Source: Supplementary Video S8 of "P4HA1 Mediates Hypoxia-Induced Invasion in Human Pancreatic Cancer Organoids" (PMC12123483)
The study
The authors grow organoids from patients' surgically removed pancreatic ductal adenocarcinomas, embed them in collagen I gel, film them in normal or low oxygen, and test what the collagen-modifying enzyme P4HA1 (prolyl 4-hydroxylase subunit alpha 1) does to their behaviour.

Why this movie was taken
It shows an organoid transduced with lentivirus to overexpress P4HA1, kept in normoxia (20% O2); the companion Video S7 shows the empty-vector control. The organoids modified this way came from two patients (PDO4 and PDO11); which one is shown is not stated. Single panel, transmitted light, differential interference contrast, 10× objective, grey scale; no fluorescent marker is shown. The surrounding material is rat collagen I gel. The methods give 30 min between images in normoxia, for 3 to 4 days at 37°C; no clock is printed. 172 frames. Scale bar 100 µm.

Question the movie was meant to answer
How do the shape and outline of an organoid with extra P4HA1 behave over time in collagen at normal oxygen, and does it extend into the gel or not?

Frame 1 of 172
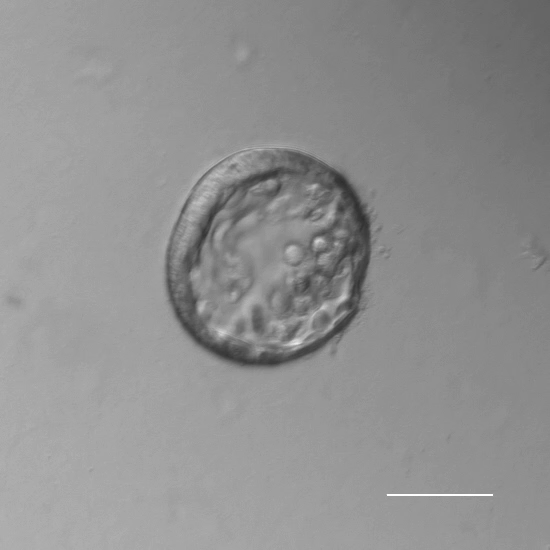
The organoid is a hollow ball of pancreatic cancer cells, a single-looking epithelial layer around a fluid-filled lumen that recalls the duct the tumour came from. In such epithelia, cells normally point their apical face at the lumen and grip the matrix basally through integrins, while cell junctions and cortical actomyosin keep the outline smooth. To invade, cells must loosen that order and push or pull on collagen fibres.

P4HA1 works inside the ER, where it uses oxygen to hydroxylate prolines so that new collagen can form stable triple helices. The rat collagen gel is already assembled, so extra enzyme would more likely act through collagen the tumour cells make themselves, or through other targets such as HIF-1α regulation, reported in other cancers. The test is whether extra P4HA1 drives invasion even when oxygen is plentiful.

For now the organoid is closed and nearly round, about 200 µm across. On one flank its wall is some 25 µm thick and striated across its depth, as tall columnar cells would be; elsewhere it is thinner. Rounded bodies in the lumen are probably shed cells, though some may be wall cells above or below focus. No strand enters the gel; the granular fringe on the thinner side could be debris or fine protrusions.

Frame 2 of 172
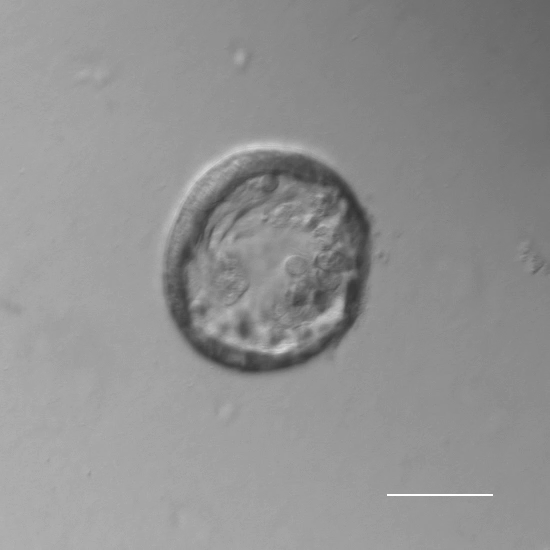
The organoid is probably already turning inside its collagen cavity, while remaining a sealed epithelial cyst with no cell or strand entering the gel. In about half an hour the large rounded body in the lumen moves down beside the thin side by about 12 µm, and an elongated dark body along the lower wall moves a similar distance away from that side, so both go the same way round. Cells crawling together along the matrix could carry attached contents like this, and drifting luminal fluid could too. The focal plane has also moved, as the changed rim and nearby debris show, so one step cannot settle it, and the apparent slight swelling cannot be read as growth or fluid secretion.

The new plane does correct the first note a little: parts of the lower and thin-side wall that looked very thin now appear as a distinct layer roughly 15 µm deep, so the epithelium is probably more even in height than it seemed, though still tallest on the striated flank. Curved ridges along that flank's luminal side may be folds of the wall seen obliquely.

The granular fringe is fainter but has not lengthened, giving no sign yet of active protrusion.

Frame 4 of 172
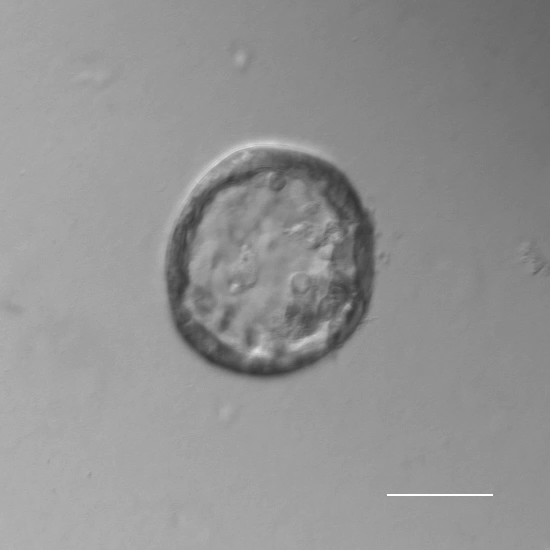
The organoid is probably rotating inside its collagen cavity. Over about an hour its contents moved in one sense: the body under the upper wall went right, the round body on the right went down, dark bodies along the bottom drifted left, and the granular cluster on the left edged up. Settling or random drift would not give this pattern, though stirred luminal fluid could. Unequal displacements suggest a tilted axis or some sliding, which would also bring new cells into view as the folds vanish and the striated flank looks thinner. Nearby gel debris changed little, so rotation, not only refocusing, may explain part of the earlier wall changes.

In other epithelial cysts, such turning comes from cells crawling together along the matrix while junctions hold, so it indicates motility without invasion. Here the outline stays closed. The fringe roughly keeps its place while the contents move, favouring debris or gel-bound material over protrusions.

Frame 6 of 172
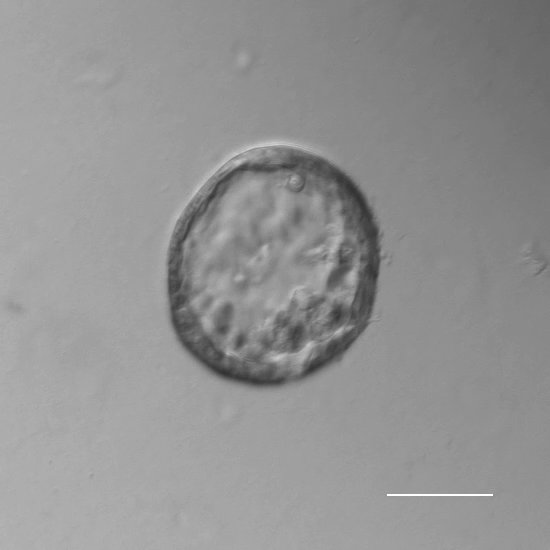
The organoid keeps turning. The round body beneath the upper wall moves on by about 15 µm, the cluster near the thin-side wall descends, and a dark body beside the lower wall moves left, in the same sense and in both half-hour steps. Such persistence favours collective crawling of the epithelium, though lumen flow is not excluded. The central features also move sideways, so the turn is still not a simple spin in the focal plane.

The lower border moves outward by about 8 µm while the upper border barely shifts, making the organoid slightly longer, and the upper-left wall looks thinner. Secreted fluid could be raising lumen pressure and stretching the wall, but a tilting, slightly oval organoid, or a small focus change, would look similar.

The bordering epithelium remains continuous. Fine spikes show on the thin side, but nearby specks stay with the gel and no spike clearly lengthens into a strand. Extra P4HA1 has not visibly produced invasion in these first hours.

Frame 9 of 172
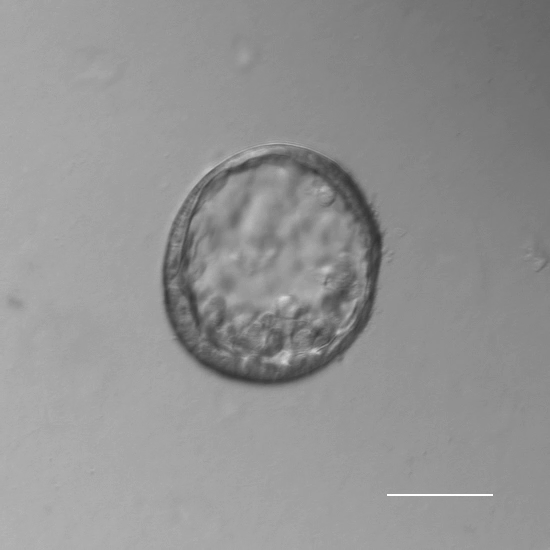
The organoid's epithelium is itself turning in the same sense as its contents, without invading. Texture within the wall shifts about 6° around the rim in the first half hour and the contents about 7°, while gel specks stay put; stirred luminal fluid would not carry the wall with it. This strongly favours cells crawling together around the cavity while staying joined. Over 1.5 hours the round body near the upper wall travels roughly 30 µm along the curve of the lining, and the fringe-side cluster descends a similar distance. The lower bodies shift more slowly the opposite way across the lumen. By the end the wall moves only about 3° per half hour, so the turning is slowing.

The border also becomes smoother: its flatter facets round out and it widens by about 7 µm with almost no change in length. Rising lumen pressure or even cortical tension could do this, as could an oval organoid turning. The wall opposite the fringe is now a crisp, cross-striated layer, consistent with intact columnar cells.

On the fringe side, bristles a few micrometres long show more clearly. They could be short protrusions or collagen fibres held at the surface, but none grows into a strand.

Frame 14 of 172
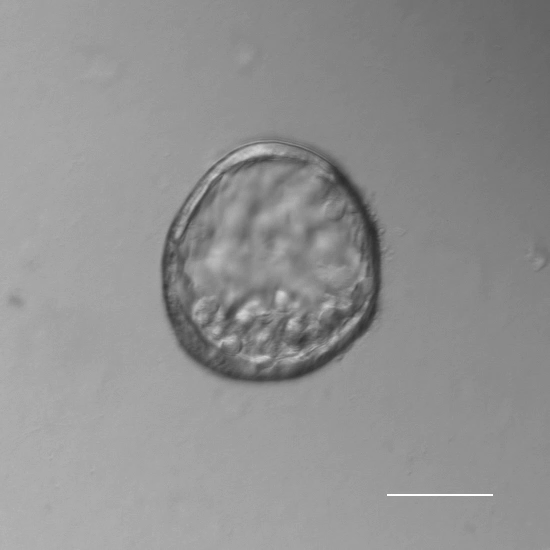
The organoid's collective turning slows almost to a stop. The round body near the upper wall advances about 17 µm in 2.5 hours, mostly in the first hour or so, and then holds its place; wall and contents slow together, to about 1° per half hour or less by around 5.5 hours. Only the fringe-side cluster keeps descending, until it merges with the heap below. Because wall and contents stop together, the cells have probably lost their shared crawling direction or gripped the collagen more firmly, although a tilting axis could contribute.

The upper-flank epithelium now shows as a brighter, broader layer, probably partly because of focus. Overall size barely changes, and a blunt shoulder returns on the lower fringe side, so the earlier rounding did not last and gives little support for rising lumen pressure.

The bristles neither lengthen nor travel, and no cells leave the closed wall. After about 6.5 hours, extra P4HA1 still has not visibly produced invasion.

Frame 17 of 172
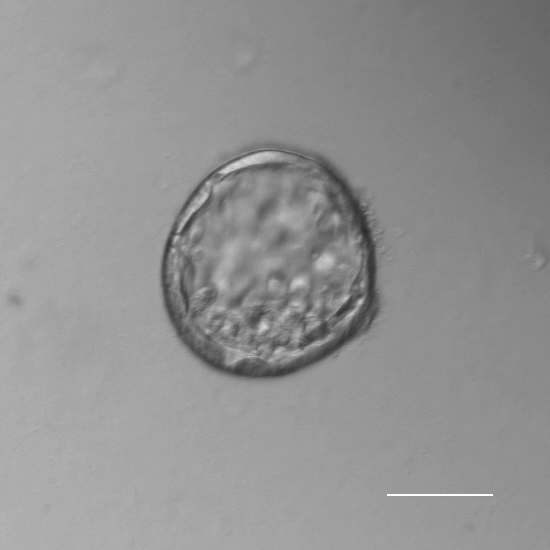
The organoid is getting smaller, probably because its lumen is losing fluid or its epithelium is contracting. Over 1.5 hours its height falls steadily from about 225 to 215 µm and its width by about 5 µm, while specks in the gel stay put and equally sharp. A small tilt could contribute, but the decline continues at each step.

The wall also relaxes from a smooth band into separate thick segments: the upper-left layer pinches between them, and a dark, domed cell or cell group now bulges at the base. Less stretched cells would bulge this way, though a rounding or newly focused cell might look similar. The round body on the lower left and a pale one near the middle rise about 12 µm, so the contents still rearrange.

On the fringe side the wall draws back from the bristles, making them more visible and favouring collagen or debris held at the surface. The lower shoulder lags behind and becomes more angular, perhaps anchored to gel; it does not extend outward as an invading strand.

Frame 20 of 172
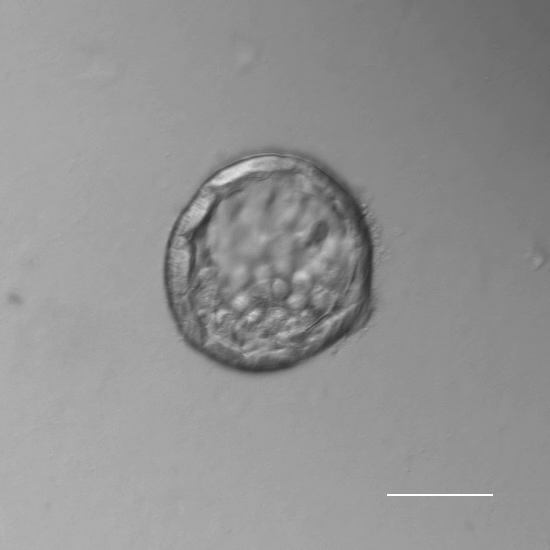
The organoid is still contracting, and its epithelium flows toward the flank opposite the fringe and thickens there. Over 1.5 hours its height falls from about 215 to 206 µm and its width from about 201 to 195 µm. The dark dome in the lower wall slides about 25–30 µm toward that flank, recognisable in every half-hour step, so this is cell movement rather than a different cell coming into focus. The clefts on the flank itself move much less. Cells arriving from the lower wall would be crowded against neighbours that are not moving, and the wall there roughly doubles in depth to 20 µm or more, with its cross-striations returning as expected of tall columnar cells. The modest shrinkage alone would not give this thickening, though a changed optical section may add to it.

Loss of lumen fluid and pressure, or actomyosin contraction, could drive the shrinkage. A dark body appears in the lumen within half an hour and persists, but its origin is unclear. The blunt shoulder remains, with no strand entering the collagen.

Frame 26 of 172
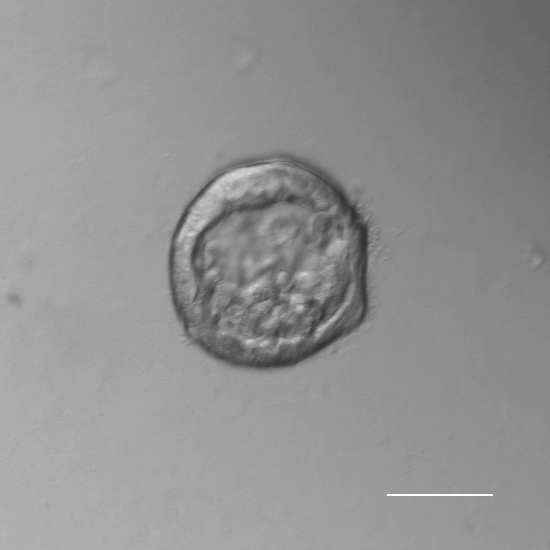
The organoid keeps contracting while its epithelium builds into a continuous thick cap around a smaller lumen. Over 3 hours its height falls from about 206 to 197 µm and its width from about 195 to 186 µm. The clefts between the bulging wall segments disappear within about 1.5 hours, and the thick layer then extends across the top, where it deepens from roughly 20 to 40 µm. A 5% fall in diameter cannot explain that doubling, so cells are probably becoming taller, sliding or piling up there, unless tilt makes the section more oblique. Lost lumen fluid and actomyosin contraction both remain possible.

The fringe-side border does not retract evenly: it flattens between two sharper corners, one at the old shoulder, suggesting that some cells stay attached to the gel as the rest pull inward. Fine bristles also become clearer at the lower left, perhaps tugged fibres or short protrusions. The border is now less round but closed, and no strand enters the collagen.

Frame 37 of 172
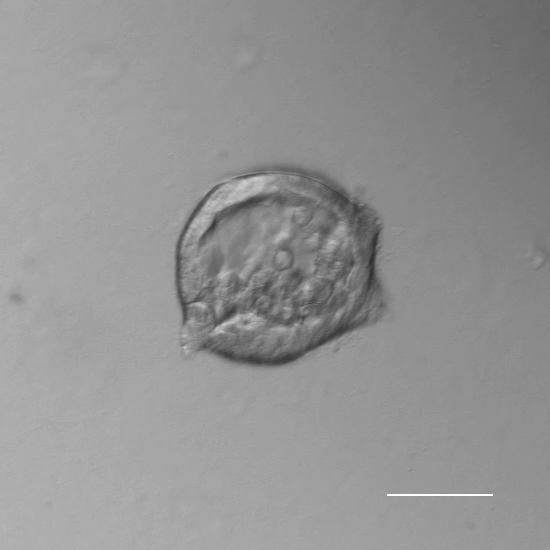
The organoid begins to break its smooth outline and push into the collagen, its first clear outward extension, between about 13.5 and 18 hours. At the lower left, where bristles had appeared, a small projection forms within an hour, and over the next hour or so a rounded cell-like body about 25 µm across appears in the wall behind it. By the end a blunt, granular bulge protrudes beside a cleft in the epithelium. Cells may be loosening their junctions and moving outward, but basal extrusion of a dying cell, or contents leaking through a weakened wall, could look similar.

On the fringe side the lower corner starts to advance early, within the first few hours, and gains about 10 µm in all while spreading into a fan; the upper corner follows later by a similar amount. Both exceed the slight drift of the gel. This favours active spreading over the simple tethering I suggested.

The organoid's height still falls, to about 185 µm, but its total section levels off in the last few hours, so contraction is ending as spreading begins. The top cap thins to roughly 25 µm, so its thickening was transient: cells may have redistributed, or tilt exaggerated it. No long strand has formed, and this movie alone cannot credit P4HA1.

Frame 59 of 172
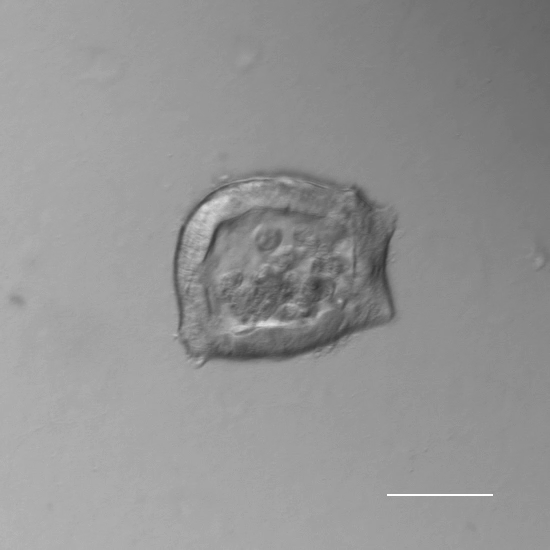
The organoid is now pulling itself into an angular shape, with a few corners gripping the collagen while the borders between them are drawn taut. Over 11 hours, to about 29 hours, both fringe-side corners advance, the upper by roughly 15 µm, far more than the gel specks drift. The border between them also moves out but stays concave, as a contractile cable of actomyosin stretched between two adhesion sites would. Height falls slightly, to about 177 µm, while width grows to about 210 µm, so general shrinkage has given way to directed spreading.

At the lower left, the cleft and rounded body disappear within about 3.5 hours and the wall becomes continuous again, leaving a spiky corner. This weakens my suggestion of extrusion or leakage there; the cells probably rejoined or rearranged within the epithelium.

The striated flank thickens to a tall, even layer around a clearer lumen with clumped, probably shed cells. Epithelial order thus persists alongside outward traction. These are broad, attached extensions; no cell or long strand leaves.

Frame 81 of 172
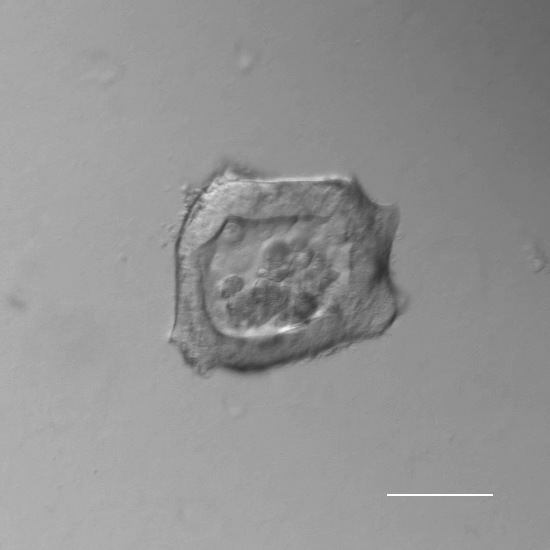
The organoid is growing again and adding a new grip site: its formerly smooth upper-left flank turns into another spiky corner by about 40 hours. Its section enlarges by about 10% and it regains some 20 µm of height, while the lumen stays about the same size, so the gain lies mainly in the cell layer. Proliferation or outward spreading of the epithelium could supply it.

Short bristles gather at the upper left around the middle of the interval, then form a ragged tuft roughly 15 µm beyond the wall. As this grows, the arched upper border becomes straight between the new corner and the old one. That repeats the fringe-side pattern and strengthens the idea of actomyosin tension between adhesion sites, though the gel fibres themselves cannot be seen to deform.

Older corners diverge: the lower-left one widens into two points, while the upper fringe-side fan barely advances and the lower one blunts, so spreading there has slowed. The wall stays continuous and thick, but its columnar striations fade, perhaps through cell rearrangement or focus. A round body appears against the upper luminal wall about two-thirds through and remains, possibly a newly shed cell. Yet no long strand or single cell enters the collagen.

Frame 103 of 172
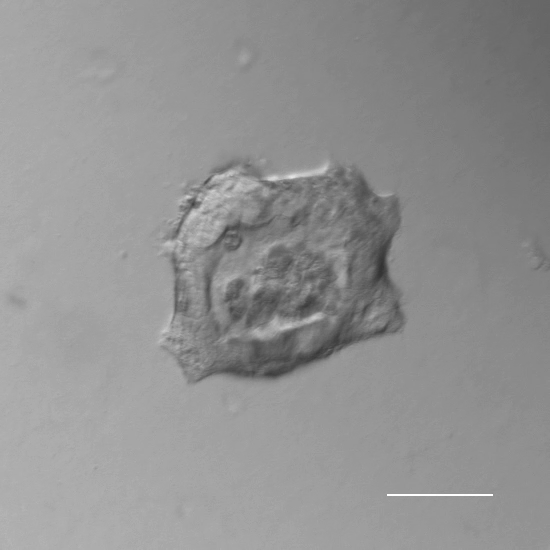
The organoid keeps enlarging outward while its epithelium also thickens inward, so by about 51 hours the outline is bigger and more jagged and the lumen smaller. Its section grows by about 8% although the lumen loses about a tenth of its area. Whole-organoid contraction would not enlarge it, so the cell layer is probably gaining cells by proliferation, with rearrangement or a change in section possibly adding to it.

The lower-left points advance by up to about 10 µm while gel specks barely move, and overall width grows to roughly 230 µm. The lower fringe-side corner, which I had described as slowing, sharpens again midway. The upper fringe-side tip flattens and then reappears, suggesting cycles of protrusion and retraction, though focus could contribute.

The upper-left tuft spreads along the wall, leaving the straight upper border about half as long, as if more cells were becoming protrusive and shortening the tensed stretch. Beneath it, the upper wall bulges into the lumen, with a crease between segments, and the lower wall thickens. The round body moves inward with the upper wall and becomes compact and granular, as a dying shed cell might. Extension remains collective: no cell or long strand detaches.

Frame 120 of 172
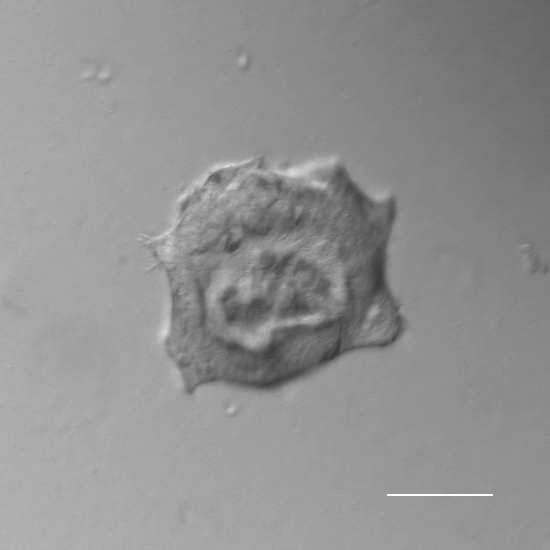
The organoid builds another gripping corner, this time midway down the flank opposite the original fringe. A few bristles there sharpen into a small point within about two hours, which advances as a broad cone by about four hours, and by about 60 hours it carries a forked tuft of fine processes reaching roughly 20 µm farther than before, well beyond the slight gel drift. The processes are probably filopodia-like protrusions or collagen fibres pulled into bundles, with cell body filling in behind them. The wall below is drawn concave toward the lower-left corner, again fitting contractile tension between grips.

The lower fringe-side corner changes differently: it rounds into a lobe about 30 µm wide with an oval body inside, perhaps a vacuole or a cell nucleus, and regains a small tip later. The upper fringe-side tip fades and returns, supporting cycles, but a late focus shift limits this, and also the apparent upper-wall thickening.

Within about 2.5 hours the lower wall's inner surface develops a step into the lumen, and it stays. With the whole section still growing by several percent, this fits continued crowding of cells. Protrusions become finer, yet the epithelium stays joined and no cell leaves.

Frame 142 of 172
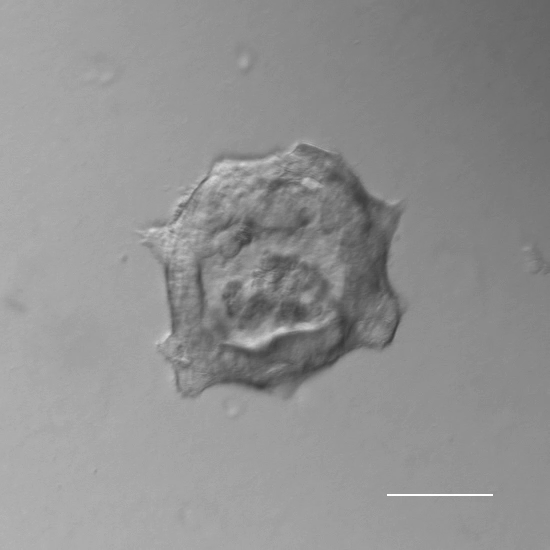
The organoid keeps probing the collagen with short protrusions and starts to grow past its own upper border. At the fringe end of that concave border, cells form a sheet that extends across it from about 61 hours. A bright slit appears beneath the sheet, where the border used to lie, and stays there as the outer edge moves beyond it. Cells probably bridged the hollow and enclosed a pocket of gel or fluid, although a change of plane could sharpen the effect.

On the lower wall a faint point is present by about 63 hours and stands some 20 µm out as a spike by 69 hours. Within half an hour its tip splits and shortens, while a broad base remains, so it fluctuates rather than maturing into a strand. The forked tuft opposite the fringe becomes a broader-based cone without reaching much farther, probably as cell body fills in behind fine processes.

In the fringe-side lobe the oval body shrinks at about 64 hours, and a small remnant lasts until almost 70 hours. Refocusing overlaps this, but gradual loss favours a vacuole over a nucleus. A pale, rounded body emerges beside the dark granular one at the upper luminal wall, consistent with further shedding or blebbing. The lower wall's step softens. No cell detaches.

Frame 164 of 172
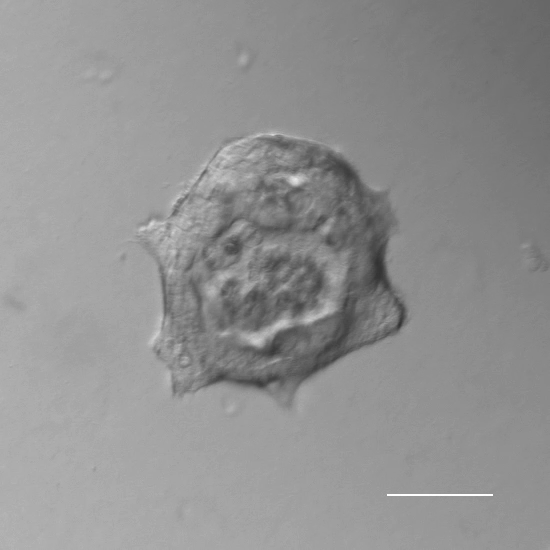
The organoid advances its upper wall into the gel as a broad front, while its grip sites keep shifting up to about 81 hours. Within roughly two hours the upper peak and the concave border beside it are lost, and by five hours they have become a dome, with the former hollow about 20 µm farther out. The bright slit that marks the old border stays in place inside, so tissue has probably been added outside it, rather than the wall merely springing outward on release of tension; tilt could still contribute.

On the border between the dome and the upper fringe-side tip, a rounded, cell-sized bulge about 25 µm across appears within half an hour, at about 78.5 hours. It lasts about 1.5 to 2 hours and then flattens back into the outline. A large bleb, or a cell rounding up as in division, could do this; no cell leaves.

The lower spike regrows by about 10 µm into a broad-based cone. The neighbouring fringe-side lobe sharpens into a point, leaving the border between them nearly straight. The upper fringe-side tip blunts, sharpens and blunts again.

The upper and lower walls bulge more clearly into the lumen and show rounded profiles, possibly nuclei, vacuoles or rounded cells. Pale bodies surround the dark granular one, favouring blebbing or further shedding. The epithelium stays joined, with no long strand.

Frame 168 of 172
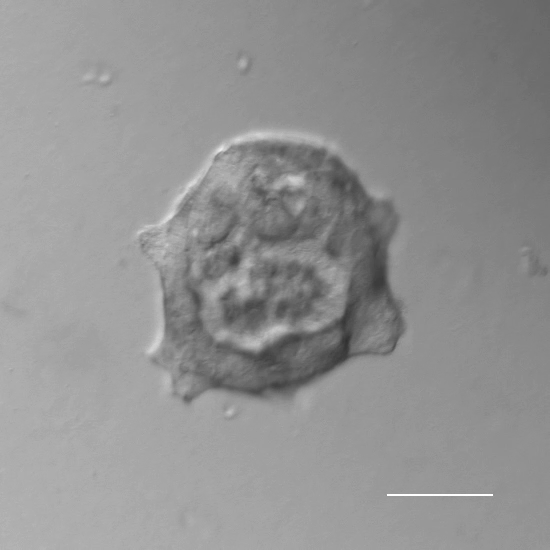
The organoid apparently lets go of another grip site while the rest of its epithelium stays attached, so turnover of its protrusions continues to about 83.5 hours. The lower cone, which I had counted as strengthening, holds for half an hour, then shrinks until only a faint remnant is left. The wall there becomes convex, as expected when adhesion is released and cortical tension rounds the border. Progressive refocusing, shown by sharper gel specks, probably exaggerates the loss. The neighbouring fringe-side lobe broadens from a point into a blunt, squared lobe, with a notch now dividing it from the lower wall. The tuft opposite also fills into a blunter cone.

Inside, the upper wall hangs about 10 µm deeper into the lumen as rounded profiles separated by an opening cleft, suggesting crowded or rounding cells, though a new plane could reveal the same. The lower wall's bulge flattens. The clumped luminal contents rearrange, but no cell or long strand leaves the epithelium.

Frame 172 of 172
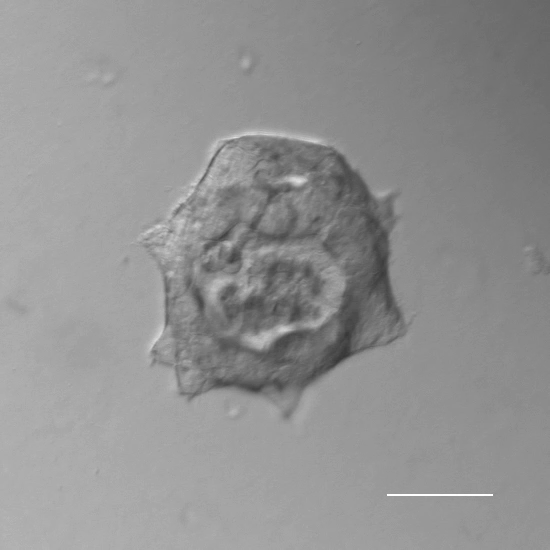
The organoid ends the movie, at about 85.5 hours, still gripping the collagen at several corners around a joined epithelium. The lower cone pushes out again within half an hour, gains roughly 15 µm in the first hour and stands about 25 µm out by the end. Gel specks keep the same sharpness until the last step, so refocusing alone does not explain this return; the cells probably re-extended there, and at least part of the earlier withdrawal was real.

The squared fringe-side lobe narrows to a point tipped by a fine process, and the border between it and the cone is drawn concave, again fitting tension between grips. The upper fringe-side tip also looks forked, but its fine processes sharpen mainly in the last, refocused view.

In the upper wall, the pale cleft disappears within about an hour, leaving a rounded, probably cell-sized profile. The cells may have closed up there, or the section shifted. The bright slit persists about 40 µm inside the outer edge.

Overall, a smooth cyst has become a larger, thick-walled, angular and protrusive one in normoxia, without long strands or detached cells. Crediting P4HA1 requires the empty-vector control.

